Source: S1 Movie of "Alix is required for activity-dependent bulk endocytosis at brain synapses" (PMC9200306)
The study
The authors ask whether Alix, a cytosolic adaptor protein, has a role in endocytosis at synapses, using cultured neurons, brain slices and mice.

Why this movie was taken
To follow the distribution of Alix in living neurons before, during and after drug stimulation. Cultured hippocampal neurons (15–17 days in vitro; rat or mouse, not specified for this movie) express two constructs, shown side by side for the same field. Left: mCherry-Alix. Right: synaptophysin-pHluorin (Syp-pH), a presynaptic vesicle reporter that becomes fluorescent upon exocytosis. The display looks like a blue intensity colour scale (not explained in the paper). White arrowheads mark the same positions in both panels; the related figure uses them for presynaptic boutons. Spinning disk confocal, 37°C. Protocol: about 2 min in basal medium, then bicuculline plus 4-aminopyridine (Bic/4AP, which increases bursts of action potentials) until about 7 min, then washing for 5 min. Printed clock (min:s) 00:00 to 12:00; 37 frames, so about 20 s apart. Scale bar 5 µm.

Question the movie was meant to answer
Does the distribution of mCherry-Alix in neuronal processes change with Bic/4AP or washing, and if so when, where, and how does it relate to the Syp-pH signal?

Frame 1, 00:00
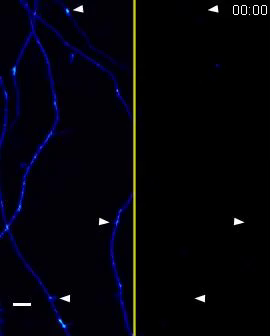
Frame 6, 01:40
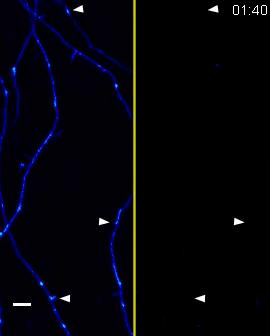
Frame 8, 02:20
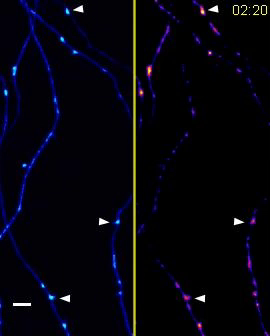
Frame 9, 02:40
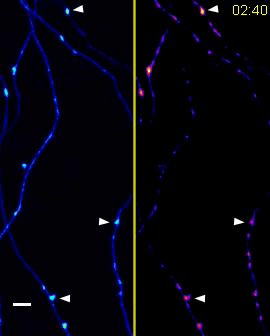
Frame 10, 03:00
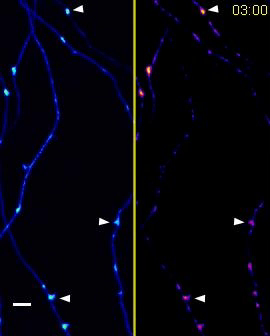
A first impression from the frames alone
An axonal side protrusion disappears as Bic/4AP takes effect, while Alix and Syp-pH light up at its base. Seen: the upper axon carries a short, Alix-filled side protrusion in frames 1-7. By frame 8, the first stimulated frame, it can no longer be seen. A compact Alix spot now sits at its base, with a bright Syp-pH spot at the matching position. No clear protrusion returns there during the wash. A fainter protrusion near the central axon's bend also stops being visible around then. Established: axonal filopodia are actin-based, and calcium and activity can remodel them. Inference: the activity burst may collapse the filopodium and draw its cytosolic Alix into a site at its base, or a nascent release site may sit at filopodium bases. The notes describe shifting protrusions before the drug but not this loss. Cytosolic Alix leaving a thin protrusion, or a small focus step at drug addition, could make it vanish without retraction.

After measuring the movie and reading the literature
Thin axon side-branches vanish as stimulation starts
In one field of cultured neurons, all three thin axon side-protrusions visible just before a drug made the cells fire faded from view within about 20-40 seconds of it; one grew back during the drug, and without a membrane marker it is untested whether they truly withdrew.

What cannot be tested comes first. The only marker filling the protrusions is cytosolic mCherry-Alix, there is one field, and there is no vehicle exchange. So withdrawal of membrane, and any role of firing, is inference.

What is seen: three thin axon protrusions are clearly present in frame 7, just before Bic/4AP, and all three (3 of 3) are lost in frames 8-9. The reported one on the upper axon, 3-4 µm long, falls from 40 to 8.7 display units in one step and never returns. A second, on the right axon, falls from 30 to 11 and then 3.8, and regrows from about 5 min, still in the drug. A third, on the central axon, was growing in frames 6-7 and is then absent. A clear Syp-pH spot appears at the base in 2 of 3; an Alix spot that starts only with the drug in 1 of 3; regrowth occurs in 1 of 3.

Several results speak against a simple story. The reported protrusion was already shortening, and its base was Alix-bright in frames 5 and 7. The second protrusion the first reader named was gone before the drug, as was another small one. Normalised to nearby axon, the largest fall comes at drug onset in only 1 of 4 regions, although the mean does. Small projections appear at boutons during the drug. A faint upper axon also fades at frame 8.

A focus step is not evident: the field does not shift, sharpness holds, and axon widths change in opposite directions. In the frame-24 dip, the right-axon protrusion stays visible. A small focal or fluid effect is still possible.

I favour real shortening of probable filopodia at about 0.55. Alix leaving intact protrusions and a focus or fluid effect each keep about 0.15. The idea that protrusion Alix moves into the base is not supported: sites without protrusions brighten as much, and the Alix spots are the paper's known recruitment.

The text does not mention protrusions, but Fig 1C shows the right-axon sequence, unmarked: protrusion, bright spot at 2 min 20 s, protrusion again at 6 min. The nearest paper opened says kainate receptors block axonal filopodial motility. Fast loss with a release spot at the base was not found in my searches; the primary papers were not opened. This is a modest lead for a membrane marker with vehicle exchange.

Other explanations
1. Cytosolic Alix leaves a protrusion that stays in place (about 0.15). For: only Alix is labelled; Alix binds at release sites. Against: main axons beside bright sites keep their Alix. Not excluded.
2. Small focus step or fluid push as drug solution is added, laying protrusions out of plane or onto the axon (about 0.15). For: faint upper axon fades at frame 8; perfusion start causes a dip at frame 24. Against: no shift, sharpness change or consistent broadening; P4 stays short about 2 min and regrows with no fluid event. Not excluded without vehicle exchange.
3. Spontaneous turnover coinciding with the drug (about 0.12). For: at least 2 protrusions went before the drug, P1 was shortening, P6 was brief. Against: 3 of 3 at once.
4. Video compression hiding weak detail once the right panel lights up (about 0.03). For: P6 is faint. Against: P1 and P4 are well above noise, and P4 is in the still figure.

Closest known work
Nearest opened: PMC4720004 (passages). It states that calcium-permeable kainate receptors block motility of axonal filopodia, citing Tashiro 2003, and that kainate receptors regulate filopodial mobility, citing Chang & De Camilli 2001; the title of Ibarretxe 2007 is fast regulation of growth cone motility by electrical activity. Same: activity or glutamate acts on axonal filopodia. Differs: a motility block thought to stabilise them, not loss within 20-40 s. Those primary papers were not opened.
PMC2696597 (passages): hippocampal axonal filopodia emerge and retract over minutes and respond to BDNF; no acute firing.
PMC3693093 (passages): 4-AP raises inhibitory bouton loss over hours; 4-AP plus bicuculline has no effect. Boutons, not filopodia.
PMC9200306 (source): same Alix and Syp-pH spots, no protrusion loss described.
PMC4049477, PMC5494894 (keyword passages): only reference lists matched.
Left as new: fast loss of thin protrusions at drug onset, with a release spot at the base in 2 of 3 and regrowth in 1 of 3.

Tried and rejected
P2 as a drug-locked loss: rejected, gone in frame 7. Alix transfer from protrusion to base: not supported. Field-wide thin-signal count (254 to 116 at frame 8): not used, since mapping shows much is axon edge and the faint upper axon. Normalising to nearby axon gave the largest fall at the drug step in only 1 of 4 regions; mobile Alix puncta disturb both reference and protrusion, so raw values are given too. Whole-field drift and sharpness change at frame 8: measured, not seen.

